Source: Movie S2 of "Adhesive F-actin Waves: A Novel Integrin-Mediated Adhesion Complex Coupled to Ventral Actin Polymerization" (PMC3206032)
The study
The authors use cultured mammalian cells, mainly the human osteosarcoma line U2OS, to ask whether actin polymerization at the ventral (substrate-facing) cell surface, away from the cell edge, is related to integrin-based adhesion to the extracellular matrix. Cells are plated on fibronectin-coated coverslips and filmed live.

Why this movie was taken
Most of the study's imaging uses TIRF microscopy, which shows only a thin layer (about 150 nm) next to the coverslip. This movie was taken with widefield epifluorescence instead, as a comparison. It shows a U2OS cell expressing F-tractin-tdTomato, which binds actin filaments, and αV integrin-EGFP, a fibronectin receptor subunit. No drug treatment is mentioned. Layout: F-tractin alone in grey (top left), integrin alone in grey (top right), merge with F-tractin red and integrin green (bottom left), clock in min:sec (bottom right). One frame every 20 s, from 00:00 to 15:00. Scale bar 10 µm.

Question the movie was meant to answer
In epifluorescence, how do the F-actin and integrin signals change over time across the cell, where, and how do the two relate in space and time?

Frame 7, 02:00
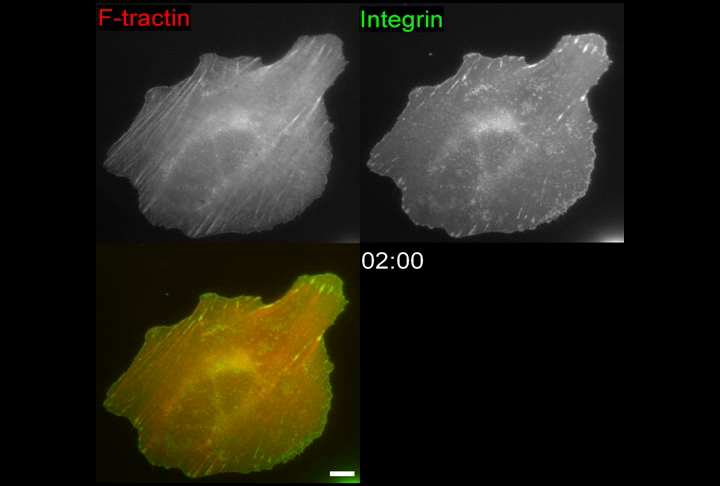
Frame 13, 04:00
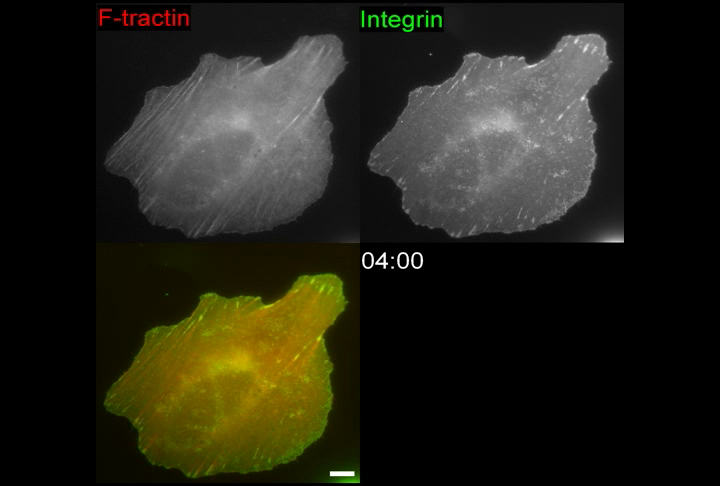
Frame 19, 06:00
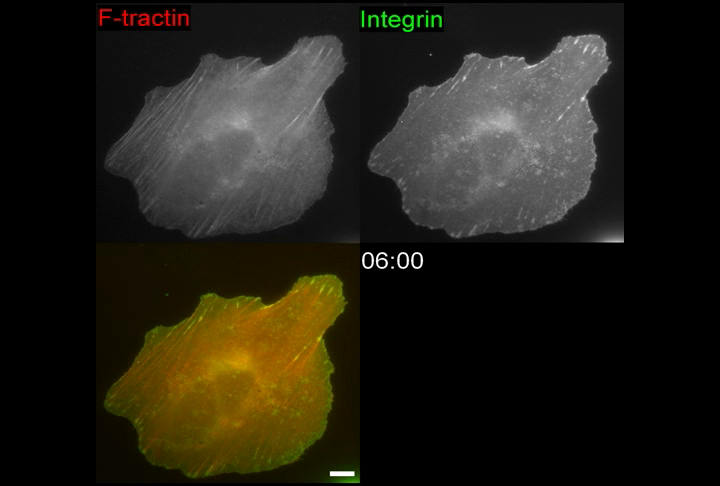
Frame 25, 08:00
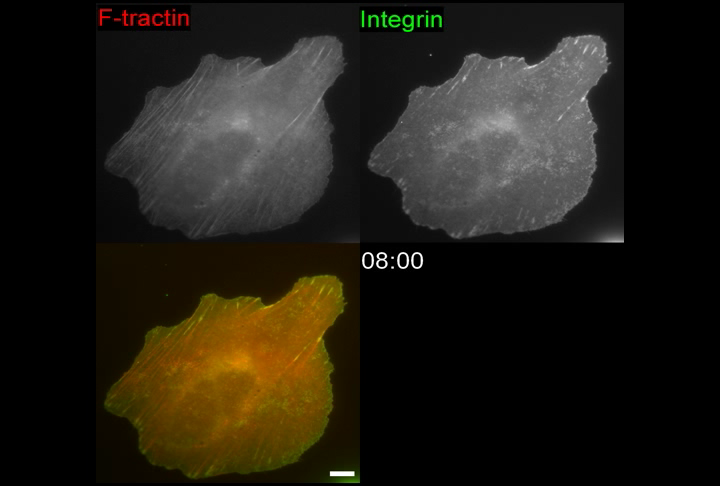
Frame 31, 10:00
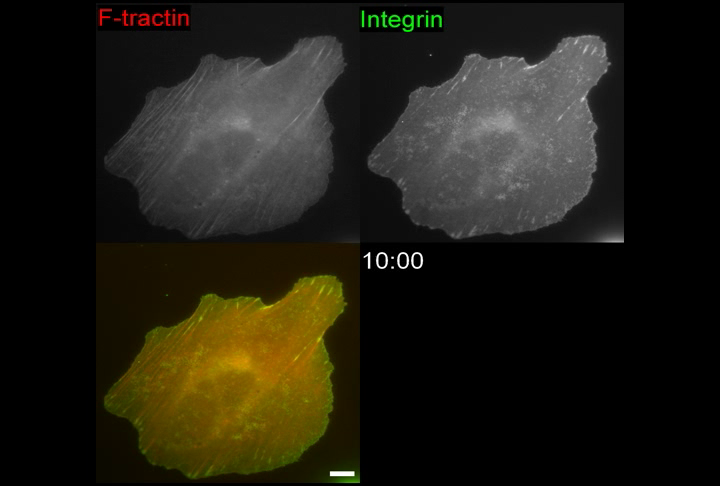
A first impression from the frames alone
Ventral actin assembly advances onto fresh membrane, away from the nucleus and toward the margin. Frames: F-tractin foci appear beside the long bundle (02:20-03:40), then as a speckled line (06:00-06:40), an arc (08:20-10:00) and a short band closer to the margin (11:00-12:00). The notes put this at about 13 µm in 7 minutes from 05:00. Ground already used mostly stays actin-poor. Established: actin nucleation in other cells can travel as excitable waves with a recovery period. Inference: a slow travelling front with a refractory zone, moving by assembly and disassembly rather than by sliding filaments. Sequential independent foci remain possible at 20 s sampling, and the late bands are faint against widefield haze.

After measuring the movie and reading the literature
Known actin wave crosses the cell's underside
One patch of actin out of thirteen tracked really travels about 11 µm from near the nucleus toward the cell margin with integrin about a minute behind, but it is the wave the paper itself pictures, and the earlier patches beside the long bundle are separate events rather than the start of it.

Missing tests first. Nothing here can show how the actin moves (no photobleaching, no Arp2/3 label or inhibitor in this movie), and the refractory zone failed its test. The claim that one front runs from the long bundle to the margin also came out against the finding.

I linked actin-positive pixels through space and time. On the lower-right side only 1 of 13 patches travels more than 4 µm; sign-flipped data give none of 2. The foci beside the bundle at 2:20-3:40 and the cluster at 5:00-6:40 are separate patches that hardly move and drift slightly toward the nucleus. My earlier statement that the wave goes in and then out was an artefact of averaging these together.

The moving patch is real. It appears at the nuclear border at 4:40, stays there until about 7:20, then becomes the arc of 8:20-10:00 and the band of 11:00-12:00. It covers 10.7 µm, going from 0.4 to 10.4 µm from the nuclear outline (fitted by hand) and from 16 to 11 µm from the cell edge, at 1.6-2.0 µm/min. Its kymograph is a clean diagonal. Integrin follows the same track over 12.2 µm; pooled over active pixels it lags actin by about a minute. Focus, drift and bleaching do not account for this. The actin track is lost at the strictest threshold, as expected for a signal only 15% above background, whereas the integrin track survives.

Avoidance of used ground is not established. Few early pixels refire, but shifted masks do as little 13% of the time, and actin shows no clear dip after its peak. In Movie S3, Arp3 fires again after at least two quiet minutes in 1980 of 7345 active pixels.

Travelling patches recur: 6 of 23 in Movie S1, a coherent Arp3 band in S3, and a front seen by eye in S4.

This is the source paper's own result. Case and Waterman describe ventral F-actin waves at 1.61±1.06 µm/min that precede integrin by 83±45 s, and Figure S1 shows this cell and this patch. Their stationary integrin speckles and the earlier work they cite favour assembly over sliding. Refractory zones are a standard idea in a recent review, and Gerisch prefers bistability in Dictyostelium; this movie cannot decide. What remains is one wave in one cell, already published, with its starting point corrected.

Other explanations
Separate foci firing in sequence: about 85% for the link between the bundle foci (2:20-3:40), the 5:00-6:40 cluster and the later wave, which are distinct components. Under 5% for the 7:20-12:00 movement, with its continuous track and kymograph; but the 20 s sampling and the break at 5 sigma leave some room.
Focus shift, drift or bleaching: under 2%. Roughly steady sharpness, sub-pixel drift, local change, integrin 60 s later, sign-flipped control empty.
Sliding bulk filaments: about 3%. Paper reports stationary integrin speckles and no block by blebbistatin, which instead raised integrin-wave frequency; actin transport itself is not measured here.
Bistable trigger wave rather than excitable pulse: not separable here. Gerisch argues for bistability in Dictyostelium.

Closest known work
Nearest: PMC3206032 (source, opened): same cell, same wave, same order and speed range. Left over: this wave starts at the nuclear border beside unconnected patches, and an untested refractory idea.
PMC2851664 (Gerisch 2010, opened in passages): Dictyostelium ventral waves, treadmilling, change direction; faster (about 100 nm/s), argued bistable.
PMC10332813 (eLife 2023 review, opened in passages): cites the source paper; notes excitable behaviour in neutrophil Hem-1 waves.
PMC12380181 (J Cell Sci 2025 review, opened in passages): cites the source paper; general account of refractory zones behind excitable waves.
PMC4289068 (abstract only): circular dorsal ruffles as an active medium; dorsal, not ventral.

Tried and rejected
My first report said the wave approaches the nucleus and then turns outward. That came from averaging separate patches into one centroid; component linking shows the one moving patch only goes outward. For the same reason I drop the pooled order test (Spearman 0.71, P = 0.013, 10 events) and the 11.7 µm pooled displacement as evidence for one front.
First nuclear ellipse was misplaced and refitted.
Raw refire comparison (1 of 430 against 353 of 5732) ignored that pixels are not independent; the mask-shift null removed it.
Coarse S1 correlation gave no usable lag; finer scales did. One call failed after partial output.
A second group of patches left of the nucleus shows no steady displacement in its pooled centroid; it was not linked into components.

